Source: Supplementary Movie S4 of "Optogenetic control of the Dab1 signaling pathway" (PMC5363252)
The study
The authors fuse mouse Dab1, an adaptor protein in the Reelin pathway, to Cry2olig, a plant protein domain that oligomerizes in blue light, and to a fluorescent protein (opto-Dab1). They illuminate all or part of cultured cells and examine signaling and cell behavior.

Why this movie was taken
It tests repeated local illumination over a long period in NIH3T3 mouse fibroblasts. Two clips are listed: 01, a cell expressing opto-Dab1-EYFP and Lifeact-mCherry (F-actin marker, shown in red); 02, a cell expressing opto-Dab1-mCherry only (red is then opto-Dab1 itself). Left: red fluorescence, confocal, 561 nm excitation; right: bright field of the same field. The white circle marks the spot given 488 nm light in each cycle (2 laser iterations per cycle). The elapsed time is printed in seconds: the first frame of clip 01 reads 0 s and the last frame of the file, apparently from clip 02, reads 4260 s; the clock probably restarts between clips. The frame interval is not stated for this movie. Scale bar 10 µm (printed in the first clip).

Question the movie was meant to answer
Does repeated local illumination of opto-Dab1 affect the shape or position of an NIH3T3 cell over time, and if so, how does any change relate to the illuminated spot?

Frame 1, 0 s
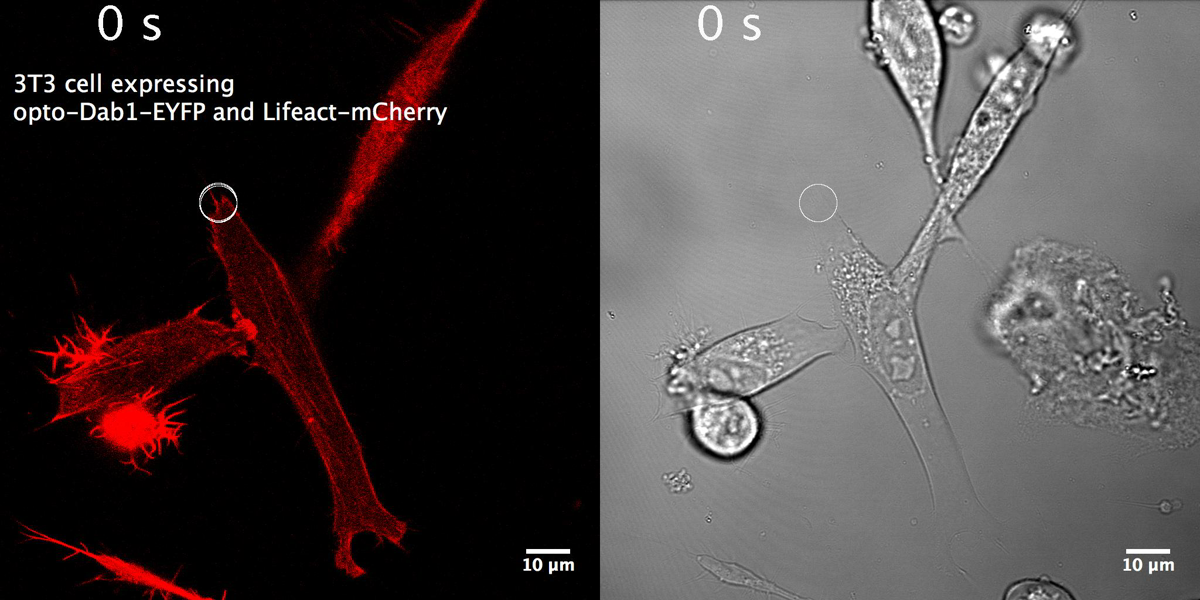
The target is an NIH3T3 fibroblast carrying a light-controlled version of Dab1. In neurons, Reelin clusters its receptors, and the Dab1 bound to their tails is phosphorylated by Src-family kinases. Phosphorylated Dab1 then recruits partners such as Crk/CrkL and PI3K, which feed into Rap1, adhesion and actin. Here Cry2olig should bypass Reelin by clustering Dab1 directly in blue light. Because Cry2 clusters disperse in the dark over minutes, repeated pulses should keep signaling locally renewed. The test is whether one activated patch can bias the shape or position of the whole cell.

The cell starts elongated and polarized, with its nucleus near mid-body. Lifeact-mCherry shows F-actin along the cortex and in thin fibres parallel to the long axis, the arrangement of a cell under lengthwise tension. The circled tip is narrow, with a few fine, filopodium-like projections and no broad lamellipodium; the opposite end splits into two actin-rich feet, probably adhesion sites. One frame cannot say which end leads. A neighbour touches the cell's flank at an actin-rich contact, and could pull on it or hinder it. Opto-Dab1-EYFP itself is not displayed, so clustering must be inferred; this is the baseline for later changes in actin and shape.

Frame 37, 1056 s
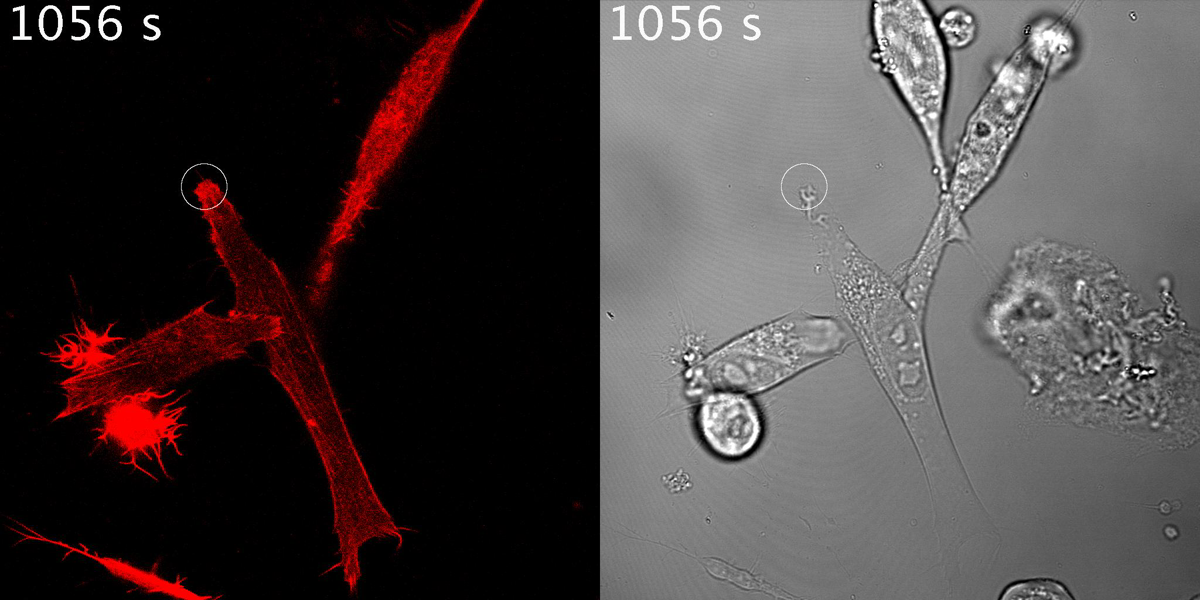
The illuminated tip builds F-actin locally and edges outward, but the cell is not yet moving as a whole. The tip changes little by 192 s. Small Lifeact-rich folds replace its sparse projections by 480 s, all inside a circle that has not moved. They gather into a dense, ruffled knob by 1056 s, about 4 µm beyond the starting tip. Peak Lifeact at the tip roughly doubles while the unlit neighbour's contact stays level, so the rise is local. The knob is also distinct in bright field, suggesting thickened, folded membrane rather than a flat, well-attached lamellipodium. Clustered Dab1 probably drives branched actin here through Src-family kinases, with Crk/CrkL or PI3K activating Rac, though none of these is visible. The circle is moved and enlarged only from 576 s, so the actin build-up precedes that shift, but the later advance is not independent of it.

Behind the knob the arm narrows, and the nucleus slips about 2 µm away from the tip. The opposite end stays extended while its two feet fill in, so the cell is stretching. The neighbour has pushed several micrometres across its flank and may be affecting its shape; spontaneous ruffling also remains possible.

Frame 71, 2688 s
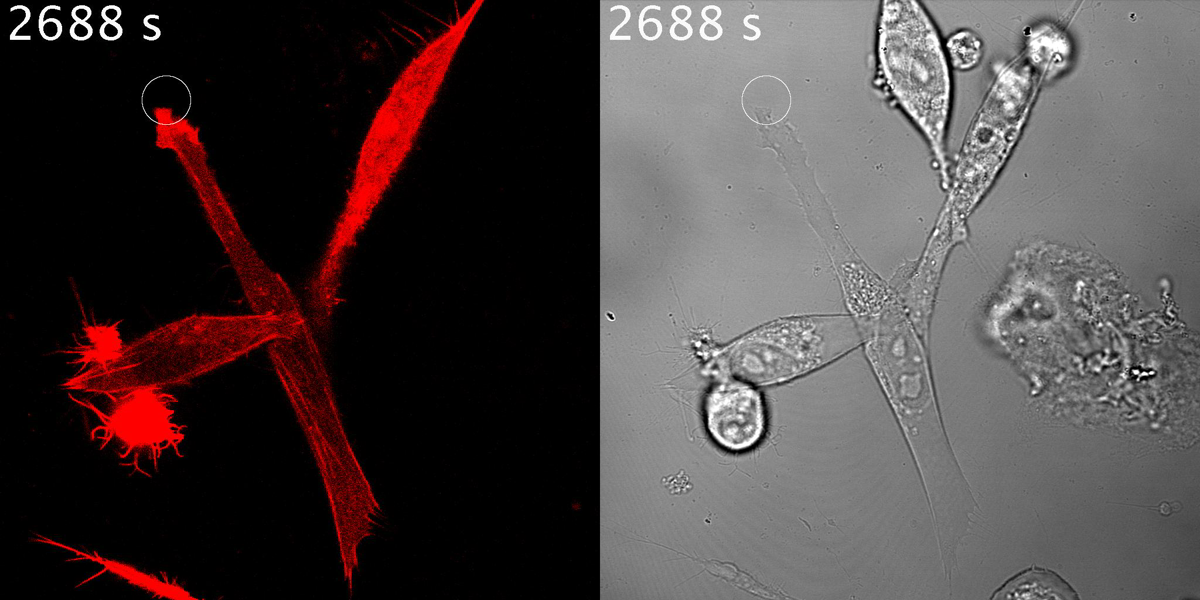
The illuminated arm now extends persistently, so the fibroblast lengthens rather than crawling as a unit. Its tip advances about 19 µm, somewhat faster in the second half, while the nucleus slips another 2–3 µm rearward and the farthest rear adhesion holds; only the rear's side foot draws in. The arm becomes long and thin, as expected if the protruding tip pulls against an anchored body.

At the tip, Lifeact-rich lobes and spikes repeatedly form and remodel, which Dab1-driven Rac activity and adhesion turnover could sustain, though neither is shown. Lifeact brightens in other cells too by 2688 s as the focus shifts onto the substrate, so neither that rise nor the tip's fainter bright-field texture need be a change in the cell.

From 1104 to 1392 s the circle lies beside the tip, touching mainly one flank, yet the tip keeps extending along its existing axis and partly outside the spot. The protrusion is therefore not steered tightly by the light; from 1488 s the circle is mostly moved ahead with the tip again. The neighbour's unlit end also builds a transient ruffle at about 1970–2590 s, so ruffling alone does not prove a light response.

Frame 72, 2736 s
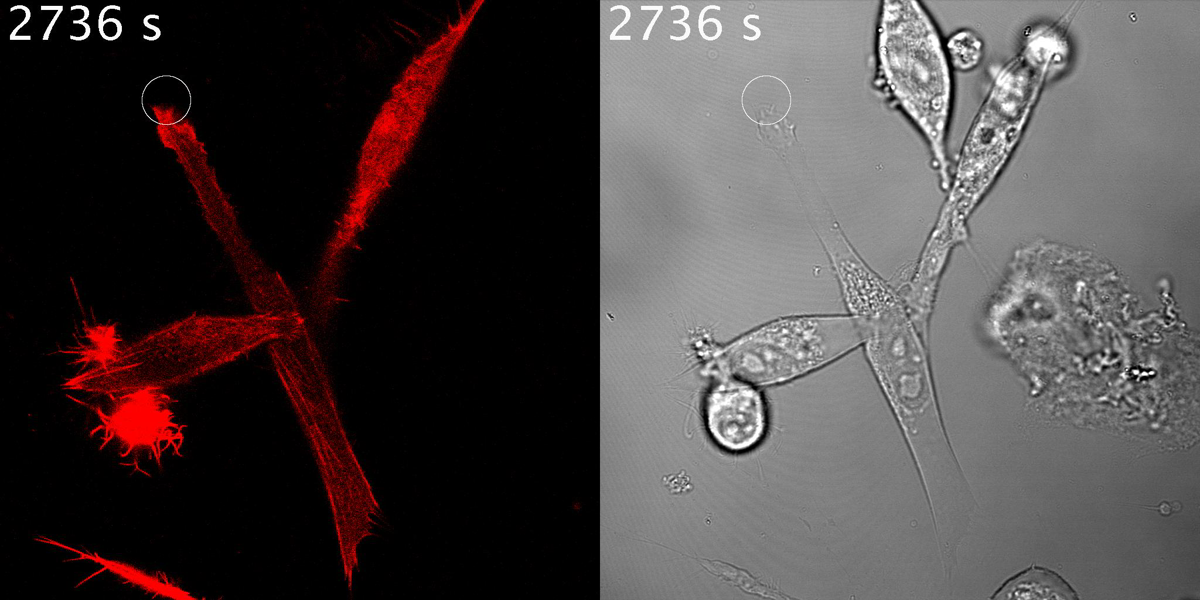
The fibroblast's illuminated tip remodels its actin while inching forward. In 48 s the blunt, Lifeact-rich block at its front becomes a narrower, splayed tuft inside the unmoved circle, while the lobe on its flank stays as a ragged ridge. The edge gains only about half a micrometre, which matches its average pace over the preceding minutes, so this is no pause: extension is simply slow compared with the reshaping of the tip. Actin assembly largely offset by retrograde flow and membrane folding would produce this, though flow is not resolved. Nucleus, rear adhesion, long stress fibres and the neighbour's contact all hold their places, so the stretched cell remains anchored and the activity stays confined to the tip.

Lifeact dims again in several cells and fine spikes now stand out along the arm and on an unlit neighbour, while bright-field contrast also shifts, so a focus change explains these better than new actin structures.

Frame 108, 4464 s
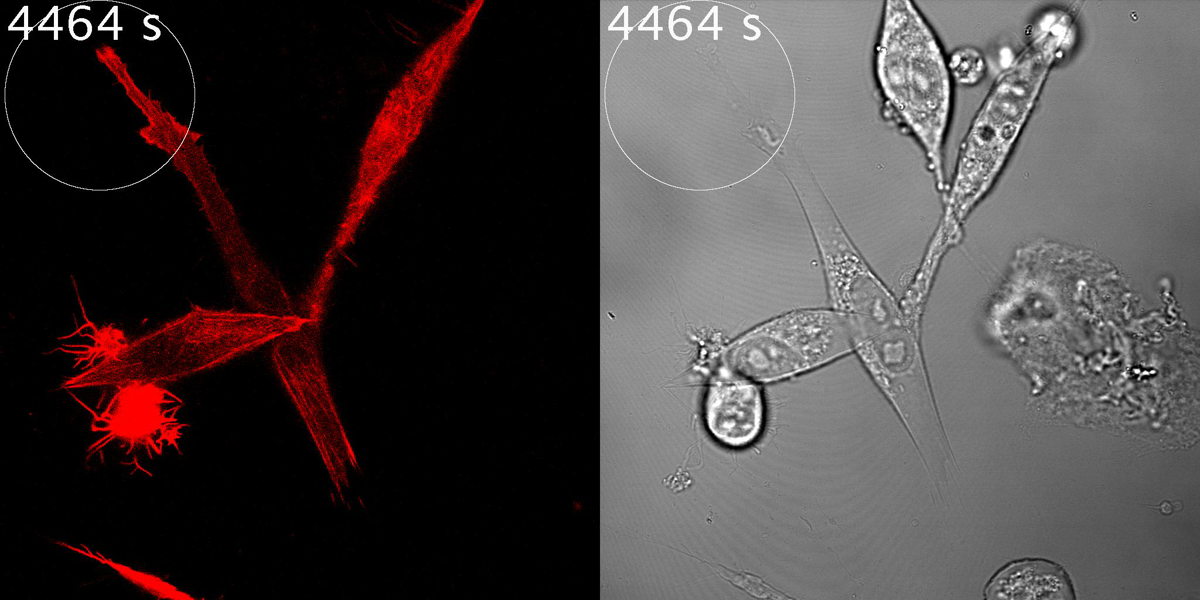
The fibroblast now turns stretching into translocation: its rear lets go while the illuminated front keeps advancing. The tip moves on throughout, about 17 µm in all, but the far rear adhesion only thins and creeps until 3504 s. It then yields in steps, at about 3504–3648, 4032–4128 and 4368–4416 s, with stalls between; the last leaves separate actin-rich specks behind, probably adhesion ends of the stress fibres. Over the interval the rear retracts about as far as the tip gains, so cell length hardly changes. The nucleus and nearby granules follow, mostly after 3500 s. This order suggests that tension built by the extended arm, with actomyosin contraction along the remaining rear stress fibres, overcame rear adhesion one set of contacts at a time.

A ruffled, Lifeact-rich shoulder appears partway along the arm by 3552 s, outside the current spot, and travels toward the tip, reaching the circle's edge by 4464 s with a thin process ahead. The broader arm behind it suggests cytoplasm filling the process.

The neighbour's contact stays put as the nucleus moves past, so simple dragging is unlikely. The circle, much enlarged from 2976 s, is shifted forward once, at 3504 s, and then stays fixed, so most of the rear retraction follows a stationary spot. Movement still follows the original axis, so Dab1 clustering may reinforce existing polarity rather than create it.

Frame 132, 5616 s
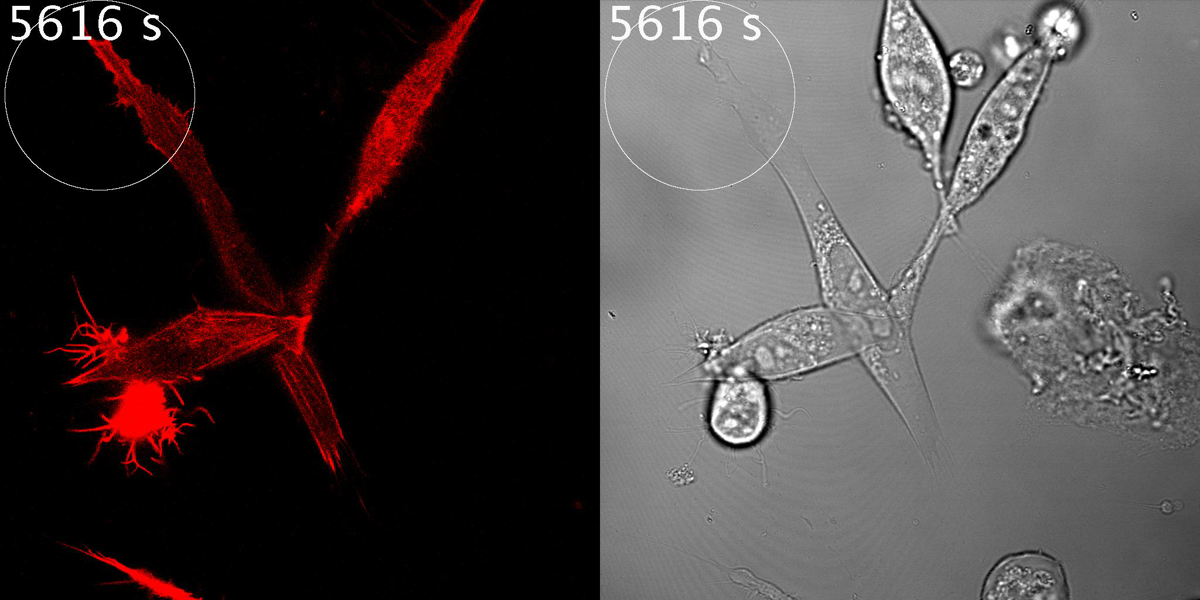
The fibroblast keeps translocating, now with its nucleus and cytoplasm moving into a front that stays inside an unmoved circle. Because the lit spot is fixed here, the advance is easy to judge, although the clock hides part of the leading tip in the later frames. The Lifeact-rich shoulder moves steadily toward the tip, its ruffles repeatedly forming and collapsing, and a broader arm with fine lengthwise fibres follows. This looks like repeated actin assembly at the margin while the arm behind becomes filled with cytoplasm.

The nucleus and its granules advance gradually, by about a third of a nuclear length (6–9 µm). Its leading nucleolus moves farther than its trailing one, so the nucleus probably stretches as it passes the neighbour's contact. The rear holds until about 5100 s, then narrows and draws in by a few micrometres, leaving a faint process, so its adhesions are probably yielding only in part. Traction from the front or actomyosin contraction could be moving the nucleus.

The unlit neighbour builds a persistent actin-rich edge at its contact from 4656 s, while holding its place. Such activity can therefore arise without local illumination, and the directional movement remains suggestive rather than proof of Dab1 control.

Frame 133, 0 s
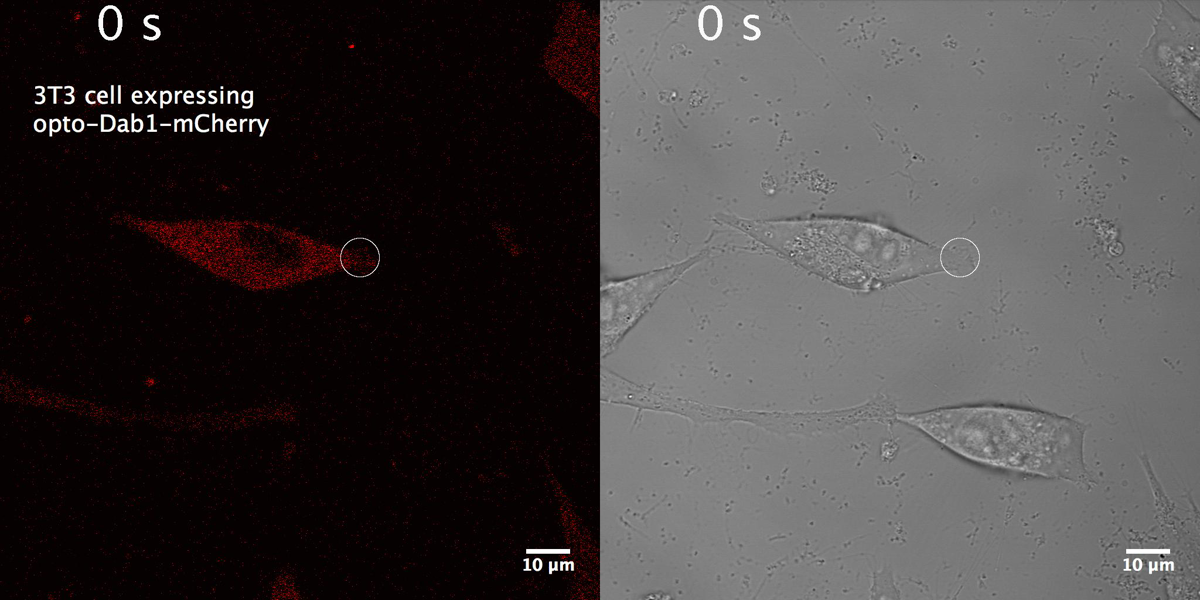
A different NIH3T3 fibroblast now provides the baseline, so nothing here continues the earlier cell's migration. Opto-Dab1-mCherry is itself visible this time: it fills the cytoplasm in a grainy but fairly even way and is weaker over the nucleus, with no distinct clusters. This fits Dab1 that is mostly unclustered before repeated blue light, although the dim, noisy signal could hide small oligomers. F-actin is now unlabelled, so any ruffling must be read from cell outline and bright field.

The cell is already a spindle, with a long tapered tail reaching a neighbour's process. The circled end holds a faint extension, probably thin cytoplasm, so some protrusion exists before any visible response. The nucleus lies somewhat nearer this end, but one frame does not establish a direction of travel.

The lower spindle-shaped neighbour shows no detectable opto-Dab1, making it a useful, though unlit, reference for spontaneous movement. Advance here would show that Lifeact is not required.

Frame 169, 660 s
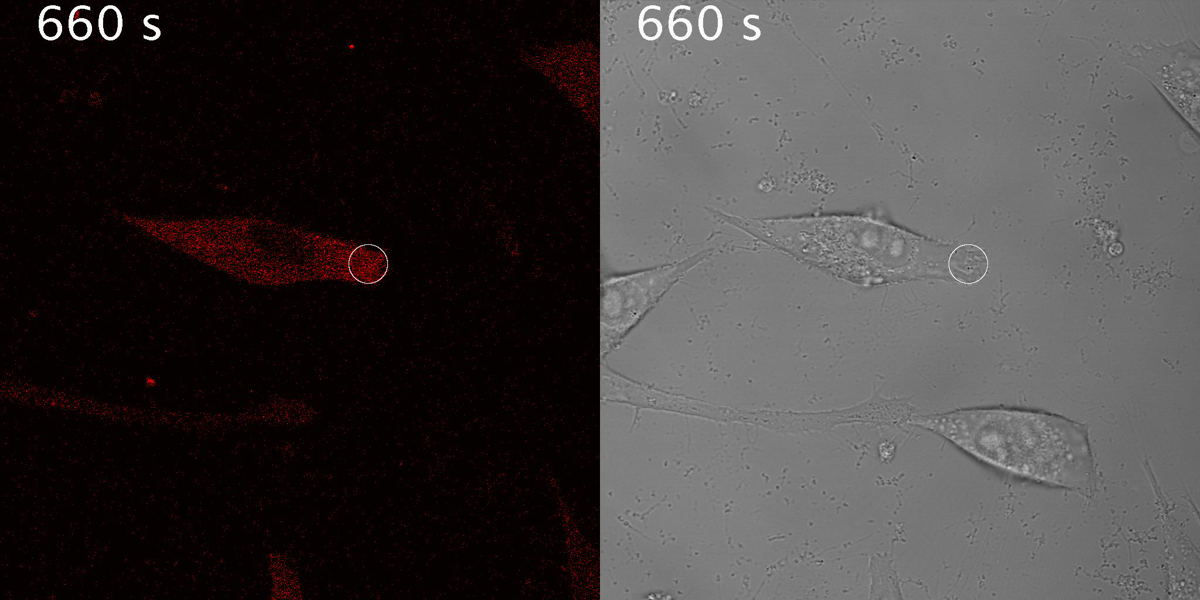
The fibroblast quickly turns its faint illuminated extension into a broad, cytoplasm-rich front that concentrates opto-Dab1, then begins to shift its body toward it. Opto-Dab1 rises at the tip by 120 s, and the front widens by 300 s, spilling past the still-fixed circle, which is moved about 3 µm forward only at 510 s. By 660 s the tip has gained only about 2–3 µm, and the nucleus follows by about 2 µm. The tail thins but stays extended, so its adhesion largely holds.

The tip starts dimmer than the rear cytoplasm, matches it by 150 s and is about 1.5 times brighter by 510 s, with its peak inside the lit spot and no distinct clusters. Local recruitment of light-clustered opto-Dab1 is the likeliest reading, since the flanking tip is dimmer, but thickening or ruffling could add to it; texture appears there in bright field. Rac-driven actin assembly is a plausible cause of the spreading, though not visible.

Unlit cells set a caution: the long process weakly carrying opto-Dab1 advances about 3 µm the same way, while the spindle-shaped cell draws in its rear. The rapid filling at the lit tip therefore supports a light response better than the modest displacement does.

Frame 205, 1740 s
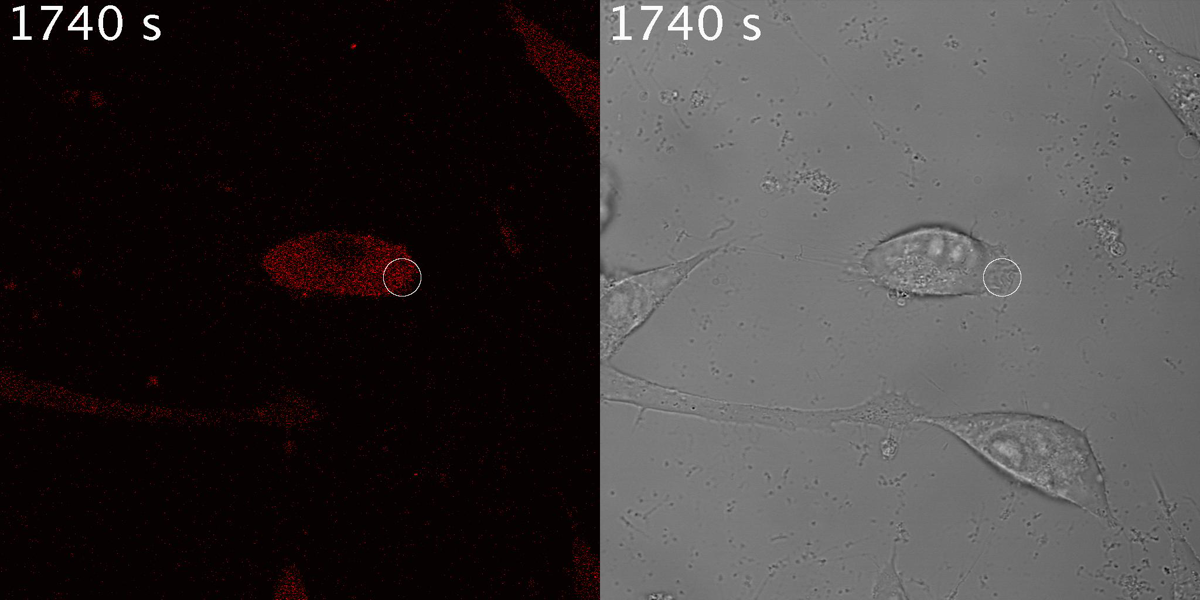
The fibroblast now lets go of its tail and recoils toward the lit end, turning slow protrusion into translocation. Until 1230 s the front widens and creeps past the fixed circle while the tail shortens slowly, faster from about 1100 s. Then the tail snaps in by about 15 µm within 60 s, moving the rear far more than the front, and the nucleus is carried forward. Fine strands left toward the neighbour's process are probably retraction fibres. So abrupt a recoil suggests stored tension and actomyosin contraction overcoming rear adhesion. The front holds through the recoil, then regains slow advance, which argues against general collapse, though light stress could still contribute.

Opto-Dab1 meanwhile concentrates inside the fixed spot, to about 1.7 times the rear cytoplasm by 1230 s. When the circle moves ahead at 1260 s, the bright patch stays at the old site while the nucleus slides toward it, then fades over several minutes to near cytoplasmic level by 1740 s. A patch that marks where the light had been, and decays once it leaves, fits reversible Cry2olig-driven recruitment, probably to the membrane, better than cell thickness alone, although volume is not measured.

No unlit neighbour shifts comparably, but spontaneous tail release remains possible.

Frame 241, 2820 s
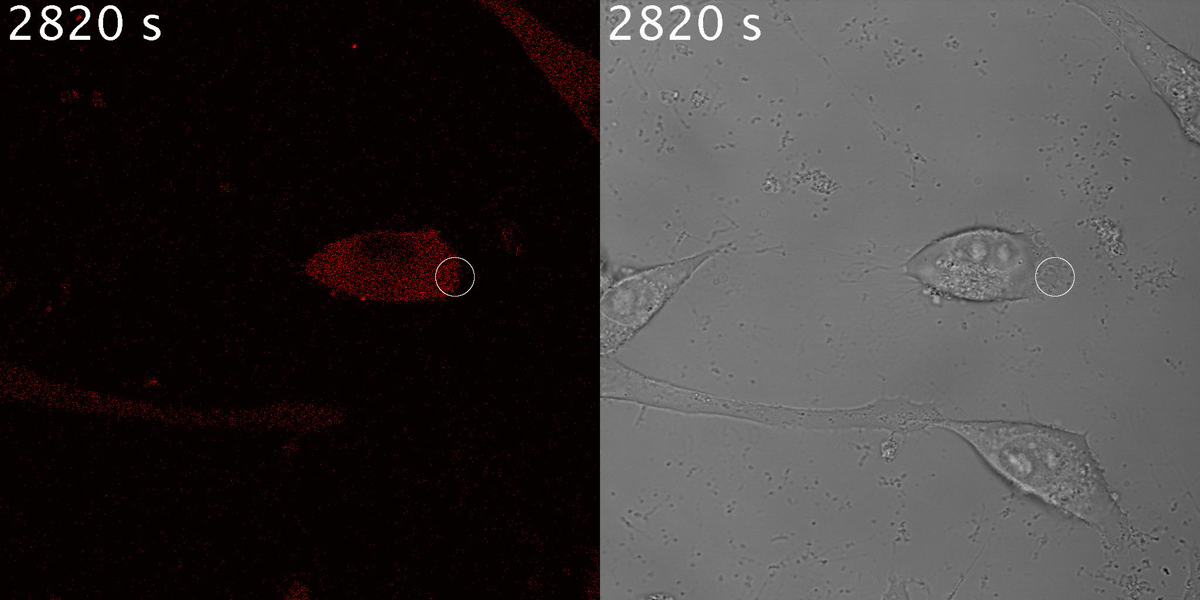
The fibroblast now crawls as a compact unit, advancing about a quarter of its length while ending near its starting length. Until 2280 s the rear leads: it draws in by nearly 8 µm while the front gains about 4 µm, so the cell shortens and the nucleus is carried forward about 6 µm. The front then leads, gaining about 6 µm against 2 µm at the rear, and the cell lengthens again. This order suggests continued actomyosin contraction after tail release alongside protrusion that never stops and later speeds up. The rear movement, leaving fine strands that are probably retraction fibres, suggests adhesions yielding gradually rather than in another large snap.

From 2280 to 2640 s the front fills and passes a fixed circle, so that advance is not produced by moving the circle. The front also forms a corner on its unlit side and does not turn toward the off-centre spot. Opto-Dab1 is now nearly even, at most about a tenth brighter at the spot than in the unlit front, without visible clusters.

The unlit process weakly carrying opto-Dab1 advances about half as far in the same direction, and the spindle-shaped neighbour also shifts that way, so spontaneous motility remains a substantial alternative.

